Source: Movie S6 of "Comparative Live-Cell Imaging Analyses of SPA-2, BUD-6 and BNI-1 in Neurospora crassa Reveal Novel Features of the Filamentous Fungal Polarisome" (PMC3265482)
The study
The authors film fluorescently tagged SPA-2, BUD-6 and BNI-1, homologues of yeast polarity proteins, at many developmental stages of the filamentous fungus Neurospora crassa, and examine gene deletion mutants.

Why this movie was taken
It is part of the hyphal wounding assays. A hypha is physically injured and the region of the septum (cross-wall) near the severed end is filmed. The strain expresses BUD-6-GFP under the ccg-1 promoter; it is not a bud-6 deletion mutant. Three stacked panels show the same field: top, FM4-64 (lipophilic dye for plasma and organelle membranes); middle, BUD-6-GFP; bottom, transmitted-light phase image (BF-PHASE). All are greyscale. The movie is a time course of concatenated z-stacks, so some changes between frames may be changes of focal plane rather than of time. The middle panel is blank in the last frame; the paper does not say why. No clock is printed and the frame interval is not given. Scale bar 5 µm.

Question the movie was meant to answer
Where is BUD-6-GFP at and around the septum after injury, does its distribution change, and how does this relate in time to any change in the shape of the hypha?

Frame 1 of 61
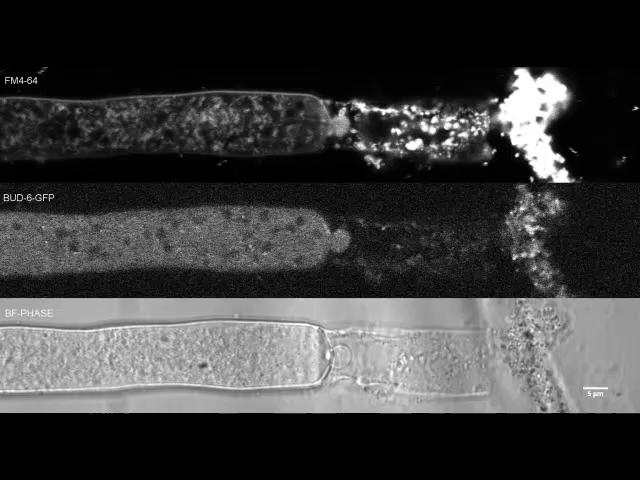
A Neurospora hypha is a turgid tube divided by septa, each with a central pore that lets cytoplasm pass between compartments. When a compartment is cut, the pore must be sealed; in related work, Woronin bodies do this within seconds, and the neighbouring compartment can later regrow through the septum. BUD-6 is a polarisome protein, which in yeast helps the formin Bni1 nucleate actin cables. The experiment asks whether BUD-6-GFP gathers at the septum after injury, and whether it does so before or after new growth.

Here the compartment beyond the septum is already dead: it is a nearly empty wall with clumped, intensely FM4-64-stained membrane remnants, and spilled contents lie past its open end. Faint signal in the BUD-6-GFP panel there may be autofluorescence or dye bleed-through. The surviving compartment keeps its dense cytoplasm and FM4-64-outlined plasma membrane, so the leak has evidently been stopped. Its septum bows toward the dead side, as expected from one-sided turgor. A small rounded bulb, continuous with the pore region, carries FM4-64 and BUD-6-GFP; it could be cytoplasm extruded before sealing or an early outgrowth. BUD-6-GFP is mostly diffuse in the cytosol, excluded from round organelles, probably nuclei or vacuoles, with no clear enrichment at the septum yet.

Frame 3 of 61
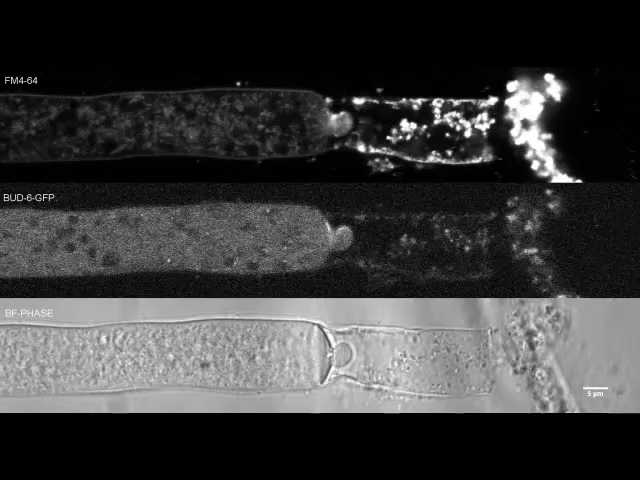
The surviving compartment stays sealed and turgid: its cytoplasm remains dense, the septum still bows toward the dead side, and the bulb at the pore keeps about the same size, so there is no sign of outgrowth yet.

BUD-6 nevertheless already marks two places above the diffuse cytosolic pool. In the section just before this one it lined part of the septum and also formed a thin rim, nearly twice the cytosolic level, on the bulb's outer flank toward one side wall. In this frame the septal line beside the pore is clearer, about twice the cytosolic level, and the bulb's rim is weaker. FM4-64 fills the bulb more evenly, so bleed-through does not explain the rim. The bulb may therefore be an early outgrowth that is beginning to polarise, although cytoplasm extruded before sealing, with BUD-6 recruited afterwards, is also possible. At the septum, BUD-6 is probably bound to the cortex, perhaps to help organise actin for membrane and wall delivery.

The membrane remnants in the dead compartment change appearance together, which fits a shift of focal plane through the stack. Both pools may have been present earlier but out of focus, and their persistence in later frames will decide.

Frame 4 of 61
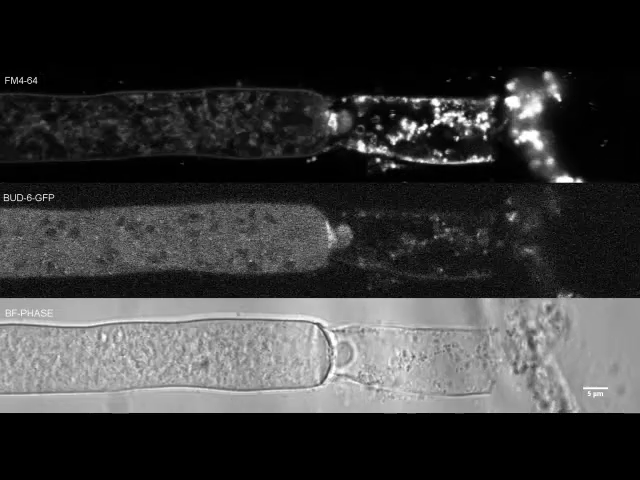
BUD-6-GFP is again concentrated at the central septum, where the bulb joins it, and now forms a brighter band than the faint line of the previous frame. This supports a real pool bound around the pore. Dye bleed-through is an unlikely explanation, because the membrane remnants in the dead compartment stain at least as strongly with FM4-64 yet are much dimmer in the BUD-6-GFP panel.

FM4-64 also brightens sharply at this spot, so membrane is densely packed there, perhaps as folded plasma membrane or vesicles around the sealed pore. BUD-6 could be recruited to that membrane to help the formin organise actin for repair or later growth, but neither actin nor wall synthesis is visible here.

The spilled remnants blur as the septum sharpens, so the focal plane has shifted again and the apparent strengthening cannot yet be called accumulation over time. The bulb has not grown, and the septum remains bowed and intact.

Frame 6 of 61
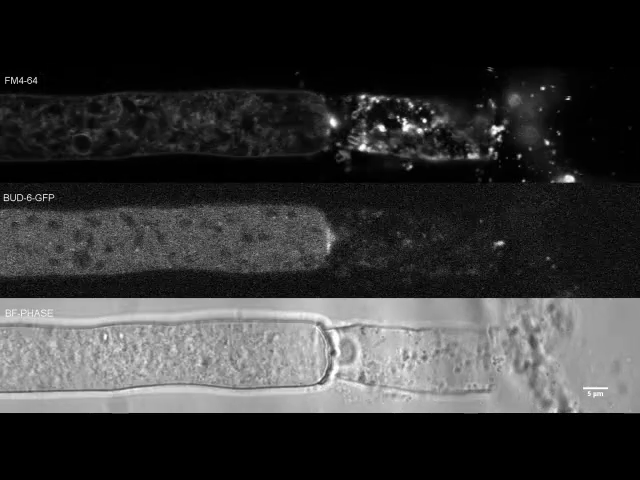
BUD-6 stays at the septum of the surviving compartment: its band still lines the central cross-wall although the bulb has dropped out of both fluorescence panels. The bulb remains about the same size in phase and has not burst or retracted, so it has probably left the optical section as the focus moved through the stack. The septal pool is therefore separable from the bulb.

Phase now shows a small dense body, about 1 µm across, at the centre of the septum. FM4-64 is confined to a compact spot on this body, and BUD-6-GFP peaks there too, then continues as an arc along the septum on either side. The body is probably the Woronin-body plug in the pore: in a companion movie of the same study the authors identify a similar body by phase, with BUD-6 and membrane gathering around it. BUD-6 thus surrounds the probable plug and also spreads over neighbouring septal cortex, beyond the densest membrane, which argues further against dye bleed-through. One bright fleck in dead material at the cut end, however, shows that signal in this panel is not always functional BUD-6.

An FM4-64-ringed organelle coincides with a BUD-6-free hole, so at least some of the excluded bodies are probably vacuoles. There is still no regrowth.

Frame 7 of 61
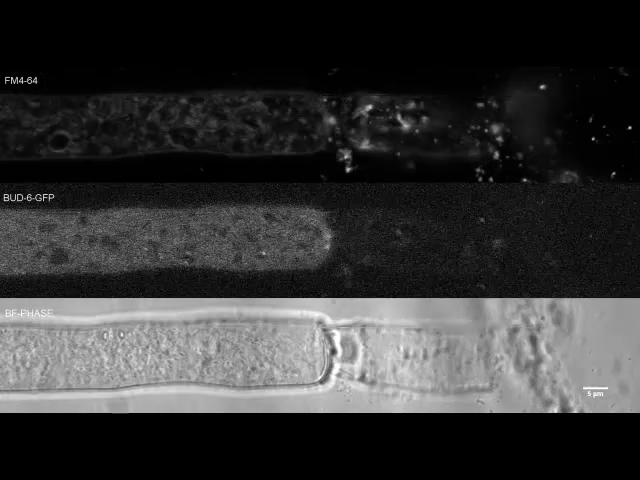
The surviving compartment keeps BUD-6 at its septum. BUD-6-GFP still marks the central cross-wall, though the line is shorter and patchier than before, and the compact FM4-64 spot at the pore has dimmed to about half. The dense body in the pore is as distinct as before in phase, so the probable plug has not been lost.

The weakening need not mean that BUD-6 or membrane is leaving. The dead compartment's membrane remnants and the fleck at its cut end fade at the same time, and dead material has no reason to change in step with living cortex, so a focal shift is the simpler explanation. Because BUD-6 and FM4-64 fade together at this depth, this section does not tell whether BUD-6 binds the septal cortex or the membrane packed around the plug.

A large FM4-64-ringed body again matches a BUD-6-free hole, supporting its identity as a vacuole. It lies about 5 µm farther from the septum than the previous one, so it either moved or is a different vacuole. Refractile granules nearby have kept their places, which argues against bulk flow and fits a sealed pore. The septum still bows, and there is no outgrowth.

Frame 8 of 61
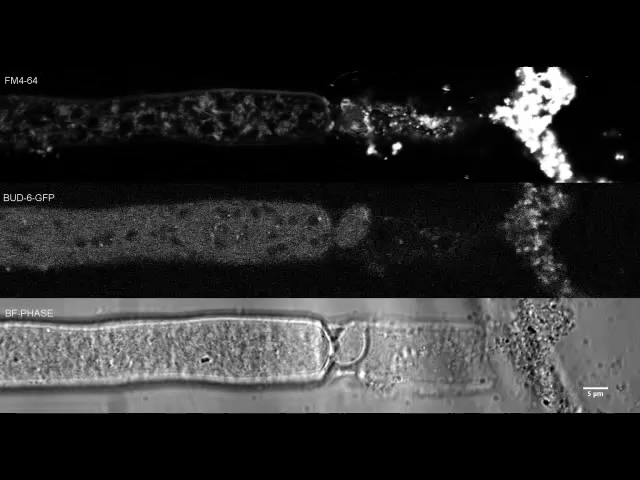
The surviving compartment has pushed its bulb farther through the septum: in phase the bulb is now about 8 µm long, up from about 5 µm, its far edge lies about 3 µm deeper in the dead compartment, and one side presses against the old side wall. The bulb kept nearly the same phase outline through all the previous sections, so a change this large is growth rather than focus. It probably means that turgor is expanding a yielding bulb surface fed with cytoplasm from the living side.

BUD-6-GFP fills the bulb at about the cytosolic level and phase shows a smooth, rounded boundary, so the bulb is probably membrane-bound rather than leaking. Only a faint brightening marks its far corner beside the wall. The bulb does not yet look like a polarised hyphal tip in this section.

The bulb and the heavily FM4-64-stained spill reappear together, much as at the start, which suggests a new z-stack has begun after a pause. The septal BUD-6 band is absent here, but this cannot be read as loss. If frames 1 to 7 were one stack, its earlier rise and fading mainly mapped depth, not recruitment over time.

The spill also gives patchy signal in the BUD-6-GFP panel, probably bleed-through or autofluorescence. The bulb has far less FM4-64 yet similar signal, so its BUD-6 is probably genuine.

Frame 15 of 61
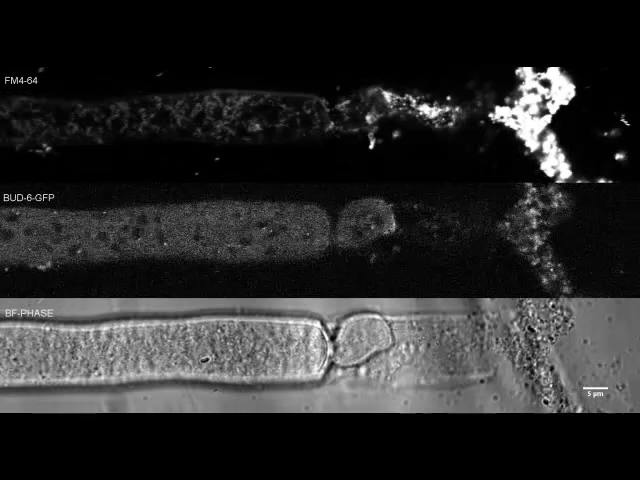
The surviving compartment is now regrowing through its septum. At matched depth, judged by the spill, the outgrowth's far edge has advanced about 5 µm into the dead compartment since the last note, keeping a smooth, closed outline. It changes little through the slices of one stack and is larger in the next, so this is growth over time.

BUD-6 has become polarised and has then changed place. Early in the preceding stack it formed a cap, about twice the level inside the bulb, at the far corner that was pressed against one side wall. Now an uneven crescent lines the free front facing the open space of the dead compartment. Neighbouring dead membrane stains strongly with FM4-64 but stays dim in the BUD-6-GFP panel, so bleed-through is unlikely. The bulb is therefore probably becoming a hyphal tip whose growth site has turned away from the wall. Turgor would push it forward while BUD-6 helps the formin direct actin-based vesicle delivery, though neither is visible.

Septal BUD-6 returned in that stack's deeper slices, at up to three times the cytosolic level and strongest at the dense body in the pore, so this pool persisted. Its absence here fits depth. In this stack the BUD-6-GFP panel has come to run one section ahead of the other two, so fine same-frame comparisons need care.

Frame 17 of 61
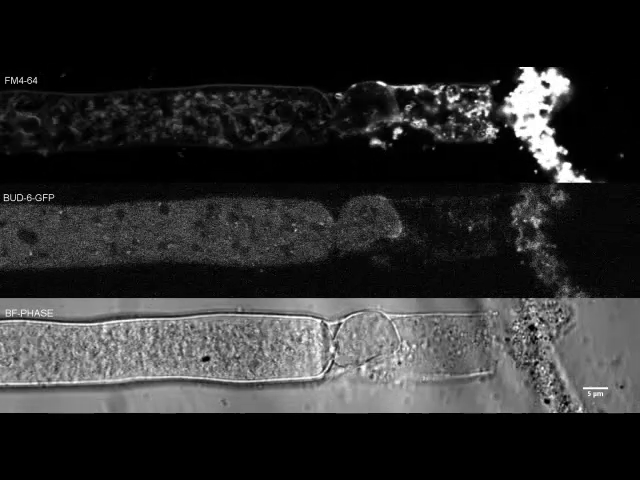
The outgrowth keeps its BUD-6 cap, which lines part of its far edge in successive sections and is strongest on the side nearer the hypha's midline. This persistence suggests a curved patch of BUD-6 on the advancing cortex rather than one chance spot, as expected if polarity is being concentrated on one part of a still broad, blunt front. FM4-64 shows only a thin outline around the outgrowth beside the brightly stained dead membranes, consistent with its own plasma membrane enclosing the new cytoplasm.

The dark gap between the living compartment and the bulb has narrowed, and their diffuse BUD-6-GFP now almost merges at mid-septum. The section has probably moved closer to the pore, through which the compartment would supply the outgrowth, but an open channel is not resolved. "Sealed" therefore means closed to the dead side, not necessarily a plugged pore.

The far edge is about 1–1.5 µm farther out in phase while the septum and old wall keep their places. Growth is likely, but a focal contribution cannot be excluded over so few sections. No distinct septal BUD-6 band is visible at this depth.

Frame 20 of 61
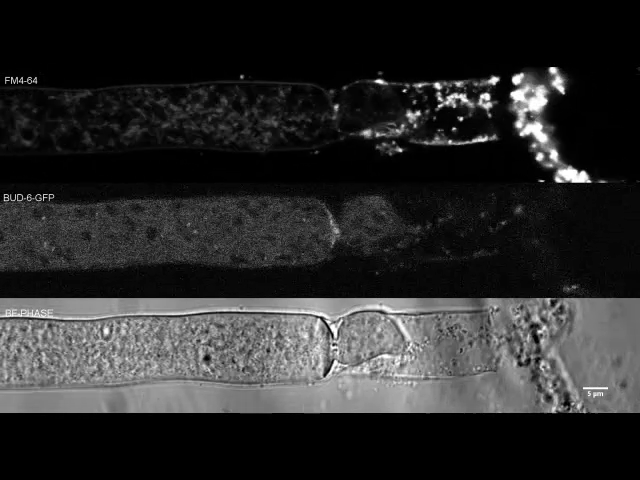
The regrowing hypha is still advancing and holds BUD-6 at two sites, its septum and the front of the outgrowth. In phase the leading edge has moved steadily, by about 1.5 µm since the last note, while the septum and old wall kept their places. The blunt front has also become more pointed at the corner where BUD-6 last formed a compact patch. Growth is therefore probably becoming focused at that corner even while the stack is being recorded, though the changing focus makes the exact distance uncertain.

As the focus moves deeper, BUD-6-GFP reappears as a bright arc along the septal face of the living compartment, nearly three times the cytosolic level and strongest at the pore, while the outgrowth's patch fades to a near-uniform haze. The spilled material dims in step, so depth explains the exchange better than BUD-6 moving from tip to septum. The septal pool has not been used up by starting new growth. It probably remains bound around the pore, perhaps helping to organise actin for transport or wall reinforcement, though neither is visible.

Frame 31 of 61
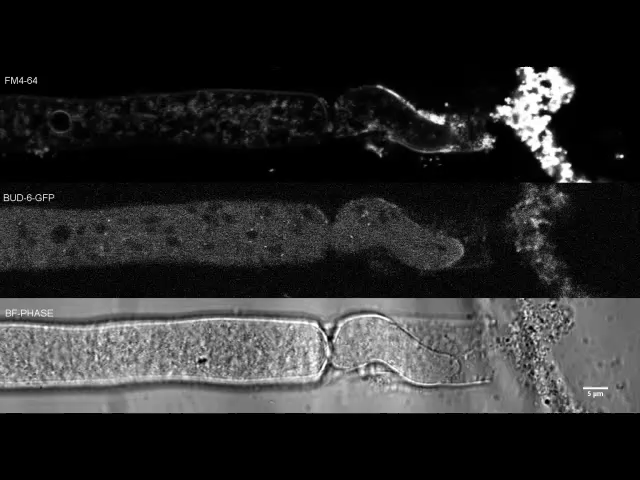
The regrowing hypha has switched from swelling to polarised tip growth inside its dead neighbour. From the broad base at the septum, it now sends out a narrower, bent tube along the side wall opposite the one the early bulb pressed against. Between matched slices of the last two stacks, its tip advances about 7 µm, too far for a focal effect.

BUD-6 is now a crescent over the rounded tip, after capping the same leading corner throughout the shallower half of the stack before. Growth is therefore probably confined to this cortical site, with turgor pushing and the formin guiding vesicles, although FM4-64 shows no distinct apical vesicle cluster. The septal BUD-6 arc reappeared in the previous stack's deeper slices, about three times the cytosolic level at its brightest, so both pools still coexist. Only a faint line shows at this depth.

The dense body, probably the Woronin-body plug, was still at the septal centre in the deepest slice of the last stack. Yet the diffuse BUD-6-GFP of parent and outgrowth merges beside the septum in middle sections. New growth evidently does not need the body to leave; cytoplasm may pass beside it or through a reopened part of the pore, which is not resolved.

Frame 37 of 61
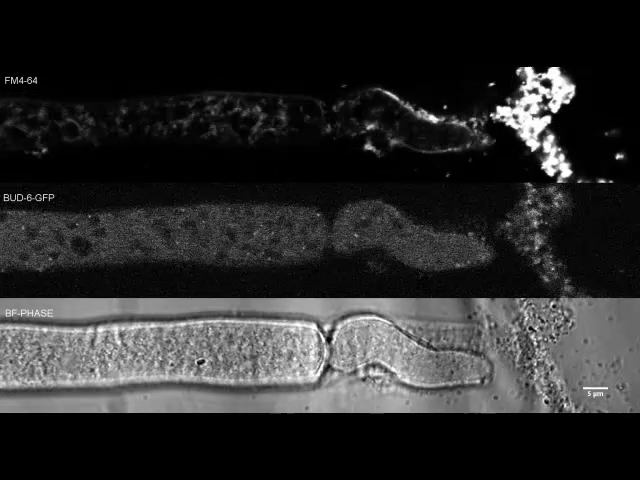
The regrowing hypha keeps extending along the inside of its dead neighbour, and its tip has now reached that compartment's open, cut end. It has advanced about 6 µm since the last note. The advance continues through the deeper sections and past the return to shallow ones, where a focal effect should have reversed, so this is real growth. The new tube stays narrower than its swollen base, as expected if wall expansion is confined to the apex.

BUD-6 remained as a crescent or patch on the leading edge as the tip moved forward, so the cap probably advances with the growing cortex. It is now only a few faint specks along the front. This section is shallow, so the change need not mean lost polarity.

BUD-6 also returned as a bright septal arc in the preceding stack's deeper sections, then disappeared as the focus reset. The septal pool therefore outlasts the start of tip growth, although its function there is not shown. The bright FM4-64 line beside the tube is probably mostly dead membrane on the old wall rather than the tube's own plasma membrane, because a few sections earlier it ran on past the tip to the cut end. The tube's own outline is much fainter.

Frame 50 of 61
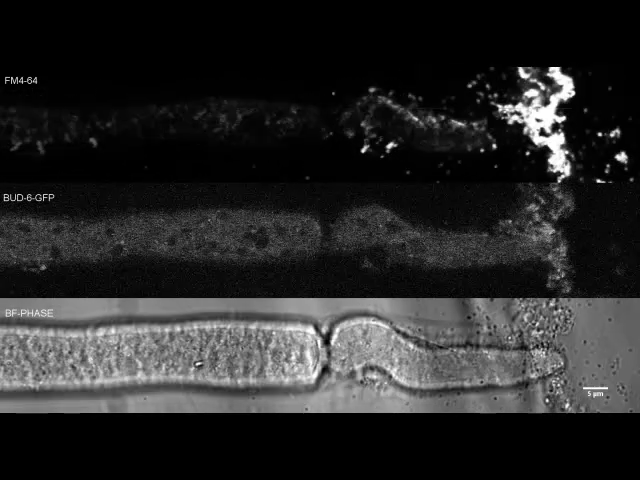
The regrowing hypha has left its dead neighbour. Its tip has passed the cut end and reached the far side of the spilled debris, about 15 µm beyond the last note. At matched shallow depth it gains about 10 µm in the latest stack, so this is real growth. The swollen base keeps its shape and the tube its width of about 8 µm, so expansion remains apical, presumably turgor-driven. Growth continues in the open, so the old wall is no longer needed as a guide.

BUD-6 capped the apex as it crossed the cut end: a clear crescent lined the rounded tip in the middle sections of the stack after the last note, and a thinner one in the next stack's middle and deeper sections. The septal arc also reappeared in one deep section of each of these stacks, nearly three times the cytosolic level. Both pools therefore persist during steady extension. Here the tip lies among debris with signal of its own, so its cap cannot be judged.

The bright FM4-64 line stops near the cut end while the tube continues with only a faint outline, which supports the view that the line is dead membrane on the old wall.

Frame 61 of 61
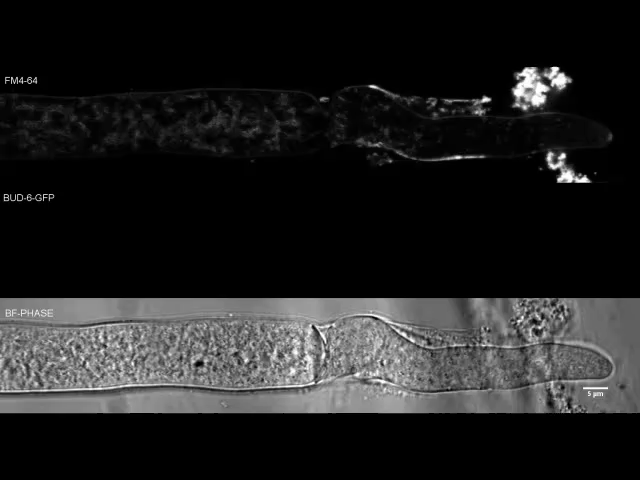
The regrown hypha is now a smooth, tapered tip growing in the open, clear of the spilled debris. It gained about 9 µm since the last note, and about 5 µm between matched slices of the last two stacks, so growth remains apical.

FM4-64 now shows a small bright patch at the apex, perhaps vesicles gathered for secretion, as in a Spitzenkörper, although one section is not proof. A thin line outlines the tube past the cut end, separate from the dead fragments on one flank, and is probably its own plasma membrane. Its interior carries only about a third of the parent compartment's FM4-64 signal, so fewer dye-stained membranes have entered it.

BUD-6 last lined the apex as a thin crescent in the middle and deeper sections of these stacks. The septum showed at most a weak line, but these sections probably stop short of the depth where its arc was bright, so loss cannot be inferred. The final frame has no BUD-6-GFP image. Overall, BUD-6 was already at the septum and on the rim of the small bulb before clear outgrowth, and tip enrichment then accompanied polarised growth. This order does not show that BUD-6 causes it.

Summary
A septate hypha survives losing a compartment by sealing its septal pore, then repolarising growth across that septum. No clock is given, so times are frame numbers, in nine repeated stacks of six or seven frames. In frame 1 the neighbour is already dead, the living compartment keeps its cytoplasm, the septum bows toward the dead side and a small bulb sits at the pore. A dense body at the septal centre, stained by FM4-64, is probably the Woronin-body plug (frames 5–7). By frame 8 the bulb has grown to about 8 µm and presses on one side wall. By frame 15 it has advanced another 5 µm with BUD-6 on its free front. By frame 31 it has narrowed into a tube with a BUD-6 crescent at its tip. The tip reaches the cut end at frame 37, the far side of the spilled debris at frame 50 and open medium at frame 61, about 50 µm beyond the bulb's first edge. The new growth presumably draws cytoplasm through the septum, with turgor expanding a soft apex while BUD-6 and the formin organise actin for vesicle delivery. Plug identity, actin, vesicle traffic and wall synthesis are not shown directly.

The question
The movie answers it partly. In the first stack BUD-6-GFP already lines the central septum, brightest around the dense body in the pore (frames 2–7), and thinly rims the small bulb (frame 2). It then caps the bulb's corner against the side wall (frames 9–10), moves to the free front (frames 15–18) and stays at the advancing tip (frames 21–25, 30–34, 38–40, 51–54, 58–60). The septal arc returns at two and a half to three times the cytosolic level in the deeper sections of every stack to frame 48, so BUD-6 gains a tip site without abandoning the septum. Because it recurs at the same depth each time, its rise and fall within frames 1–7 was mainly depth, not recruitment. Later stacks probably stop short of that depth. Whether septum or bulb was marked first is unknown, because both were present when filming began; a companion BUD-6 movie shows septal signal before any outgrowth. In another study of injured *Neurospora*, actin-associated endocytic patches likewise gather at the plugged septum and then cap the new tip (PMC12387980). Cause is not tested.

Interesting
First, the BUD-6 patch moved before the hypha turned. It sat at the corner against one side wall, then on the free front, then compacted at the corner from which the tube emerged toward the opposite wall. BUD-6 may choose the direction, or follow a softer or less obstructed site once the wall blocks growth. Confidence is moderate; ablating or displacing the patch, or comparing bud-6 deletion mutants, would test this.

Second, the probable plug stays at the septal centre at least to frame 35 while the outgrowth elongates, and parent and outgrowth signal merge beside the septum. The outgrowth has about as many small BUD-6-free holes per area as its parent but only about a third to a half of its internal FM4-64. Organelles may thus pass, while dye-loaded membranes pass less readily or have had less time to enter. Confidence is low; nuclear, vacuolar and Woronin-body markers filmed across the pore would decide.

Third, within stacks the leading edge advances about 0.6 µm per frame while the outgrowth is swollen (frames 15–28) and about 0.9 µm per frame once it is a tube (frames 29–61), with no obvious change on leaving the old wall. Larger jumps between some stacks (for example frames 49–50) suggest unequal pauses, so one overall rate would mislead. Narrowing may focus the same supply on a smaller apex, or secretion may strengthen. Confidence is low without a clock; timed imaging and photoactivated cytosol could measure both.

